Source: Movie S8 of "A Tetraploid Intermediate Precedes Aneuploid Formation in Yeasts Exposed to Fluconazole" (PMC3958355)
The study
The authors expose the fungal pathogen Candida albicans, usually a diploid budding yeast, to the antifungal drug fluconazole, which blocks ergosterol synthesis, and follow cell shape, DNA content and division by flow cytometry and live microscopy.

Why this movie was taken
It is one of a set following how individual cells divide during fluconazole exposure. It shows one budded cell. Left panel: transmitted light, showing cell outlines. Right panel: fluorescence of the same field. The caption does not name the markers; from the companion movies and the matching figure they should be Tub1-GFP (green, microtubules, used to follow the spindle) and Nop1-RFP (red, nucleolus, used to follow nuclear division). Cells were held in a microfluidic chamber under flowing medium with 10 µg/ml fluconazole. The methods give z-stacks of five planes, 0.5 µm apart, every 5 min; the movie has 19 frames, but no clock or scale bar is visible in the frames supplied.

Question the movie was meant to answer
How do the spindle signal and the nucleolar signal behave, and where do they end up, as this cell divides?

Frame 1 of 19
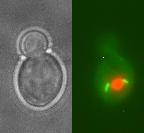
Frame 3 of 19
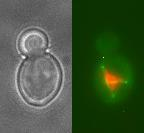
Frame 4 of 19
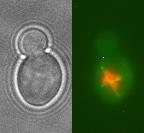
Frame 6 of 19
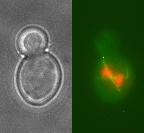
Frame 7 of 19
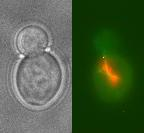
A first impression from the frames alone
Two separate spindles on opposite sides of one nucleolar mass pull it into a triangle, then a four-armed star. Seen: two separated Tub1-GFP bars flank one Nop1-RFP mass in frames 1-2. They become lines that cross through it, and the mass becomes three-cornered (frame 3) then four-armed (frame 4). Established: a normal yeast nucleus has one bipolar spindle. Inference: two bipolar spindles share one nucleolus, so rDNA-bearing chromatin is probably pulled toward up to four poles and some chromosomes could attach to poles of both spindles. The fourth pole is faint, so a tripolar array remains possible. The fluconazole background makes extra spindles plausible, but the star shape and the sharing of one nucleolus are the informative parts.

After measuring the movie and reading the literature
Two spindles stretch one nucleolus
In one drug-treated yeast cell, two division spindles lengthen and cross over a single nucleolus, which changes from round to three-cornered and then, for one frame, roughly star-shaped; the source paper already prints this cell and reports its two spindles.

What cannot be tested comes first. This movie has no marker for spindle poles, nuclear envelope or kinetochores, and its z-planes are merged. Whether one nucleus holds both spindles, and whether any chromosome attaches to both, stays open.

What is seen is one cell. In frames 1 and 2 two short tubulin bars flank one rounded nucleolar mass. Both lengthen, from 11.5 to 16.4 px and from 8.5 to 13.1 px. In frame 3 the tubulin forms a T and the nucleolus has three corners; in frame 4 the tubulin is an X with four arms. The nucleolus then has three firm lobes. The fourth is a shallow bump that fails the strict lobe count. By frame 5 the star is gone and the mass is simply elongated. The first reader's star is therefore only partly right. Leakage of green into red exists, but subtracting it leaves the outline.

Among the other five movies opened, one (S7) has two spindles on one nucleolus, and they run side by side without a star. Large masses with three or more lobes number 1 of 189 there, against 2 of 19 here; these are repeated frames of a few cells, not independent cells. The untreated control stretches along a single spindle. Crossed spindles with a star are thus 1 of 6 movies.

The best reading is two bipolar spindles elongating together across one shared or confluent nucleolar mass. One small nucleolus then enters the bud and two masses stay and coalesce. A tripolar array is less likely, because two bars come first. Two apposed nuclei overlapping in projection are a real alternative: the authors label the set tetraploid or dikaryotic, and nuclei can re-fuse. That both spindles mechanically draw out the rDNA is inference. The authors think merotelic attachment unlikely in this yeast.

The finding belongs to the source paper. Figure 6A prints this cell, with triangle and star at 385 and 390 minutes. The text says both spindles elongate simultaneously and only one crosses the neck, in 6 of 13 divisions. Figure 10 draws crossing spindles in a distorted nucleus. Figure S2 shows two spindles with separate nucleoli, and Figure 3 single spindles, so neither shows the star. The nearest other paper opened, a commentary, already says four poles compete for one chromosome set. What is left is a description of an outline, in one cell, for one or two frames. Interest is low.

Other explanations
Rivals to two bipolar spindles (they share the remaining 20%):
1. Tripolar array, about 10%. For: frame 3 looks three-armed, and red has 3 strict lobes in frame 4. Against: two separate bars come first; green has four arms in frame 4.
2. One elongated spindle plus cytoplasmic (astral) microtubules forming arms, about 7%. For: a side line in frame 6 lies away from the red mass and is probably astral. Against: two bright compact bars in frames 1-2.
3. Green bleed or codec smear makes the red shape, about 3%. For: bleed is measurable. Against: outline survives subtraction.
Separate question, one nucleus or two: two closely apposed nuclei (dikaryon) overlapping in projection, about 30%, compatible with two spindles. For: the Fig 6 legend says 'tetraploid/diakaryotic cells' and the image is flat. Against: one round mass in frames 1-2. Final coalescence does not decide it, because separated nuclei can re-fuse (Fig S4).

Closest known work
Nearest: PMC3958355 (source, opened): same cell, same two spindles, star panel printed; left as new is only a description of the outline. PMC3958336 (opened, commentary): four rather than two spindle poles compete to separate one diploid or tetraploid set, the same idea; no shape. PMC5797091 (opened at passages, C. albicans int1 sep7): two spindles in a binucleate mother ending in separate nuclei; no shared nucleolus described. PMC5471349 (opened at passages, Cryptococcus with fluconazole): mislocated spindles and higher ploidy; no crossed spindles in the passages read. PMC6091489 (abstract only): chromosome loss model in polyploid yeast.

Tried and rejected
Solidity as a star detector: failed, frame 4 is not unusual; replaced by lobe counting, which supports three lobes, not four. Bleed-through as the cause: measured, insufficient. Repeat in S7: not found, spindles stay side by side. Searches for star-shaped nucleoli or two-spindle yeast nuclei returned nothing closer than the source. Plane-by-plane check: impossible on a flat movie.

